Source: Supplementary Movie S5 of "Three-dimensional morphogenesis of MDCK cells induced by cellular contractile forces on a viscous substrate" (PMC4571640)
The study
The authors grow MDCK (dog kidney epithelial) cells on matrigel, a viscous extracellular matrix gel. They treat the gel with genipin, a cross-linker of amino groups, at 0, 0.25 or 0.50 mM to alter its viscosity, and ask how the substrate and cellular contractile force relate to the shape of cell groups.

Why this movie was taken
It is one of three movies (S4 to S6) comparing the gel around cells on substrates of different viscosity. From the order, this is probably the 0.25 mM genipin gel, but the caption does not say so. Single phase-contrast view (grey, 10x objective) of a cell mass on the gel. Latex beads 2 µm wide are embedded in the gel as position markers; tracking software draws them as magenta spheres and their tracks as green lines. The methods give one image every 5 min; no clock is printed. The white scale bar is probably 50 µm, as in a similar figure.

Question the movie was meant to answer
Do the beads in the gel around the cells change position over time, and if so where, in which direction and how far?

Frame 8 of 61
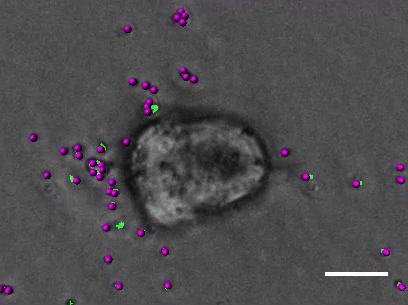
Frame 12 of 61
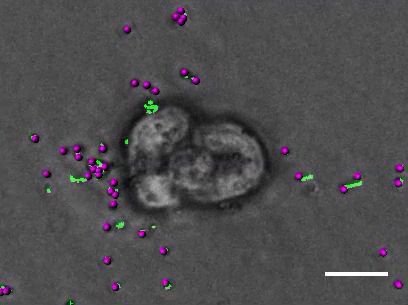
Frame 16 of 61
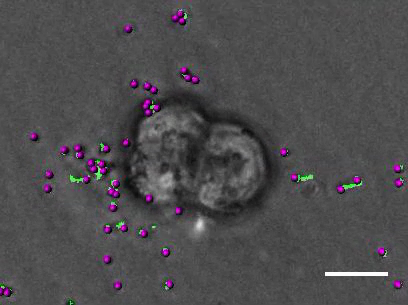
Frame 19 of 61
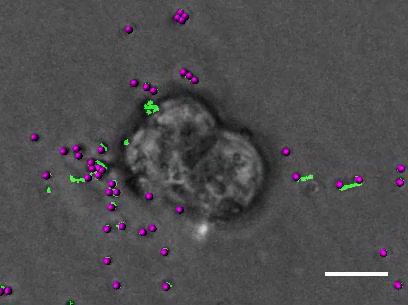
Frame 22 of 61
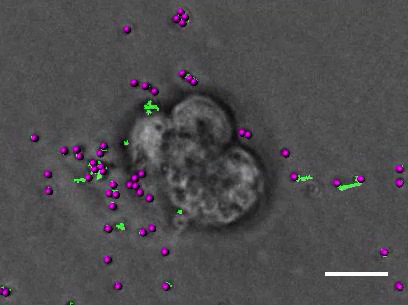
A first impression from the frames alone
A bead pair overridden by the turning mass is uncovered about 2.5 h later almost where it was. Seen: two markers appear in the tip-side furrow at frames 21-26 and are lost as the cells cover them. Two markers return in the furrow at frames 57-59 within roughly 5 µm of the same place. Dark spots on the rim at a similar place in the early frames may be the same beads. Meanwhile the mass turned by a large angle and split and fused several times over this patch. Inference: if they are the same beads, gel in contact with the moving cells was hardly dragged, although beads much farther out travelled 35-75 µm. Traction would then be transmitted outward past a nearly fixed patch, or the far beads are not moving with the gel. The notes treat the late pair only as newly uncovered.

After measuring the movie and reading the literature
Beads covered by cells reappear nearly in place
Two marker beads in the gel were covered by a moving clump of kidney cells and, about two and a half hours later, what are probably the same two beads came back into view about 4 micrometres away, in a film where most other beads also hardly moved.

Two limits first: the pair could not be followed while covered, and nothing here measures depth, force or motion beneath the cells.

A clump of MDCK cells sits on matrigel that is probably lightly cross-linked. The first reader saw two beads at its shoulder vanish under the cells and return about 2.5 h later in nearly the same place. For this 1 pair in 1 movie, the observation holds. A dark spot keeps its place in the rim through frames 1-20 while the outline changes, and stands clear of the cells by frame 18. It is then marked as two beads. The cell edge covers the patch from about frame 27 and retreats by about frame 56. Two markers return with similar spacing, 3.9 µm from the early pair after drift correction. Chance gives such a pair at 1% of uniform points or fewer, though beads are clustered. Against identity, the pair's angle changed and a third object lies nearby. I put same beads at about 80%; a hidden excursion and return is not excluded.

A nearly fixed patch is ordinary here. After drift, 57 of 67 track segments moved 10 px or less and 4 moved over 20 px. The same kind of measurement gives a median of 31 px in S4 and 0.7 px in S6, matching the paper's statement that deformation falls as viscosity rises. No other opened movie shows the event itself (0 of 3).

The reader asked whether traction passes outward around a fixed patch, or whether far beads are not moving with the gel. In S5, 4 of 5 close pairs containing a traveller had a nearly still neighbour, against 1 of 76 in S4 and 8 of 24 in S2. That favours the second reading, at about 60%, but the pairs share a few travellers. One still marker is doubtful, since it is missing at frame 11 with no obvious bead there. Another neighbour crept 5.7 µm towards the mass, so the gel is not wholly still. Whether travellers lie at another depth, on a soft layer or on a strand is untested.

Figures 2, 3 and 6 do not show this; Figure 2b shows gaps in laminin round a mass at 0.25 mM, compatible with patchy gel. Supplementary Figure 1 was unavailable. The nearest paper opened, PMC13768457, reports still and moving regions around spheroids. What is left as new is one returning pair and a handful of discordant neighbours. Fluorescent beads imaged in depth would test both. I score it low.

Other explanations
(1) Different beads at the same place, about 15%. For: hidden for 2.6 h, changed angle, third object nearby. Against: chance 1% or less for uniform points, similar spacing. (2) Markers are cell-edge features, under 5%. Against: the spot stays while the edge moves and stands clear of it at frames 18-20 and 58-59. (3) Beads moved and came back while hidden, about 10%; nothing here excludes it. (4) Traction passed outward through a continuous gel past a fixed patch, about 15%. Against: discordant neighbours 4 of 5 pairs. For: bead at (287,149) did creep 5.7 µm after drift correction, leftward to the mass, more than the pair; so the gel is not wholly still. (5) Travellers at another depth, on a soft surface layer, or drawn by a cell process or matrix strand: likely form of decoupling, untested with one focal plane. (6) Marker or track errors: the steady marker at (357,178) first appears at frame 9 beside a traveller, is missing at frame 11, and no obvious bead is seen there in that frame, so it may be out of focus or a false detection. The two travellers meet late and could be swapped. This lowers confidence in the bead-level contrast.

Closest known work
PMC4571640 (opened in full): same movie; lower deformation on genipin gel is theirs. Nearest other paper, PMC13768457 (opened at relevant passages): landmarks around MDA-MB-231 spheroids in basement membrane extract; some regions move inward early, another stays still for about 50 h. Same: uneven matrix displacement around one cell mass. Differs: embedded cancer spheroids, regional rather than close neighbours, no covered beads. PMC9943890 (keyword passages): rotating T84 colonies; no gel bead displacement in passages found. PMC3382645 (search opening only): smooth muscle cells displace collagen at up to 300 µm. Left as new: one pair covered and returned in place, and discordant neighbours in 4 of 5 close pairs, in one movie.

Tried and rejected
Rotation of the mass by optical flow: failed, mask wrong. Following the pair under cells at frames 40-56: failed, 76% at search limit. Early history of the lower-right triplet: rim shadow not separable from beads. Pair angle as identity test: changed by about 35-40 deg and the early pair is itself variable. Uniform chance test: ignores clustering. Search for other in-place returns: selects by closeness, so not independent. First drift script failed part-way, redone in a check. Cannot be run: depth, motion beneath the mass, force.

